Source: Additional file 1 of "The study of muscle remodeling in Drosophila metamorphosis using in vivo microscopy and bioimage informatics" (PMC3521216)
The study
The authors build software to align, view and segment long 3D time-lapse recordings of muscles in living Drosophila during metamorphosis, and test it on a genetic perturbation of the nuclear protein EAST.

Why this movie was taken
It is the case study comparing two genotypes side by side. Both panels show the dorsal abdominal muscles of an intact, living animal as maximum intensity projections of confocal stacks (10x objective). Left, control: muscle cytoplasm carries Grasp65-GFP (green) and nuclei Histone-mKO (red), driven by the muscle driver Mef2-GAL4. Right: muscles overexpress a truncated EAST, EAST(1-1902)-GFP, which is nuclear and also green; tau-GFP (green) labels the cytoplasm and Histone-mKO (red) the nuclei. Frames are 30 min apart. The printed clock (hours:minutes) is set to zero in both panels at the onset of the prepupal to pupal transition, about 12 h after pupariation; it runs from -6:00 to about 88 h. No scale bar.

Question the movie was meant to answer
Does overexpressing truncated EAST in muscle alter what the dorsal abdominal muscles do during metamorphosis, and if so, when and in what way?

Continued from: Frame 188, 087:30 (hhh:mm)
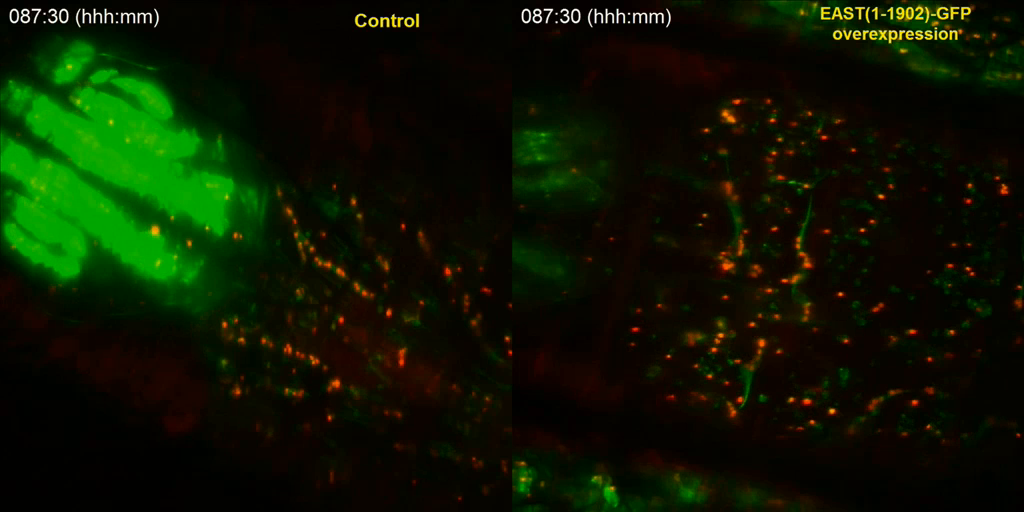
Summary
During metamorphosis most larval abdominal muscles die, a few fibres are spared and remodel, and new flight muscle forms in the thorax. In other work, ecdysone directs these fates. At -6:00 both animals carry segmental, multinucleate larval fibres. Around 0:00 both abdomens shift backward and compact, as expected of head eversion, exposing a thorax strewn with debris. The control loses its medial sheets in this step, by about 2:00, after their edges round and nuclei brighten. Its lateral blocks follow, leaving slender strands among loose nuclei by about 28:30. EAST(1-1902) medial blocks stay coherent until about 14:30, fragment from about 17:30, and with the lateral sheets break up through about 35:00, exposing broader oblique fibres that later thin and bend. Control nuclei bunch on the thin strands by about 46:30, then spread into rows by about 82:30. Control thoracic masses, probably dorsal longitudinal flight muscles, compact until about 35:00, lengthen about 1.7-fold by 44:00, then gain girth, slowing by the end. At 87:30 control nuclear rows run roughly along the body, while EAST(1-1902) remnants run mainly transversely. Abdominal thickening is not resolved in either animal.

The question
Partly. Truncated EAST appears to alter the muscles at three stages. At -6:00 fibres already look narrower and gapped. At the transition the control's medial sheets shatter, whereas their EAST(1-1902) counterparts survive the same abdominal shift and break down some 15 to 25 h later, so histolysis is delayed but not blocked. A later paper from this field likewise lists an EAST fragment as delaying external oblique death (PMC4855724), although it may rest on the same data. By 58:30 and 87:30 the spared fibres have bent and turned across the body axis, whereas control rows stay longitudinal or oblique. Delay is the best-supported difference. With one animal per genotype, different fields of view and different cytoplasmic markers, causation is unproven. Tau-GFP could itself affect microtubules, and slower development after head eversion is not excluded. The empty zone in front of the abdomen appears in both animals and is not evidence of muscle loss.

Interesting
1. Control nuclei clump on strands at about 46:30 and lie in rows on the same tracks at 82:30. Spared fibres probably keep their nuclei through extreme atrophy and redistribute them, as in other work (PMC5504860). Confidence is fairly high, though new adult fibres could occupy the same place. Photoconverting larval muscle nuclei would distinguish them.

2. EAST(1-1902) fibres withdraw an arm before turning transverse (about 48:30 to 58:30). Nuclear clustering at this time also occurs in the control, so the abnormality is the bending and loss of ends. Failed attachment to the epidermis, followed by tension from the remaining anchors, could cause it. Reorientation is clear; the mechanism is a guess. Imaging integrin and tendon-cell markers, with tau-GFP alone as a control, would test it.

3. Neighbouring doomed EAST(1-1902) fibres die at different times: one beside the midline fragments by 20:30 while more anterior medial blocks stay whole. Position along the body may set the delay, since Atrophin knockdown also spares anterior external obliques most (PMC4855724). Confidence is moderate, since injury could kill one fibre. Live caspase and autophagy reporters, with EAST expressed in single fibres, would test this.

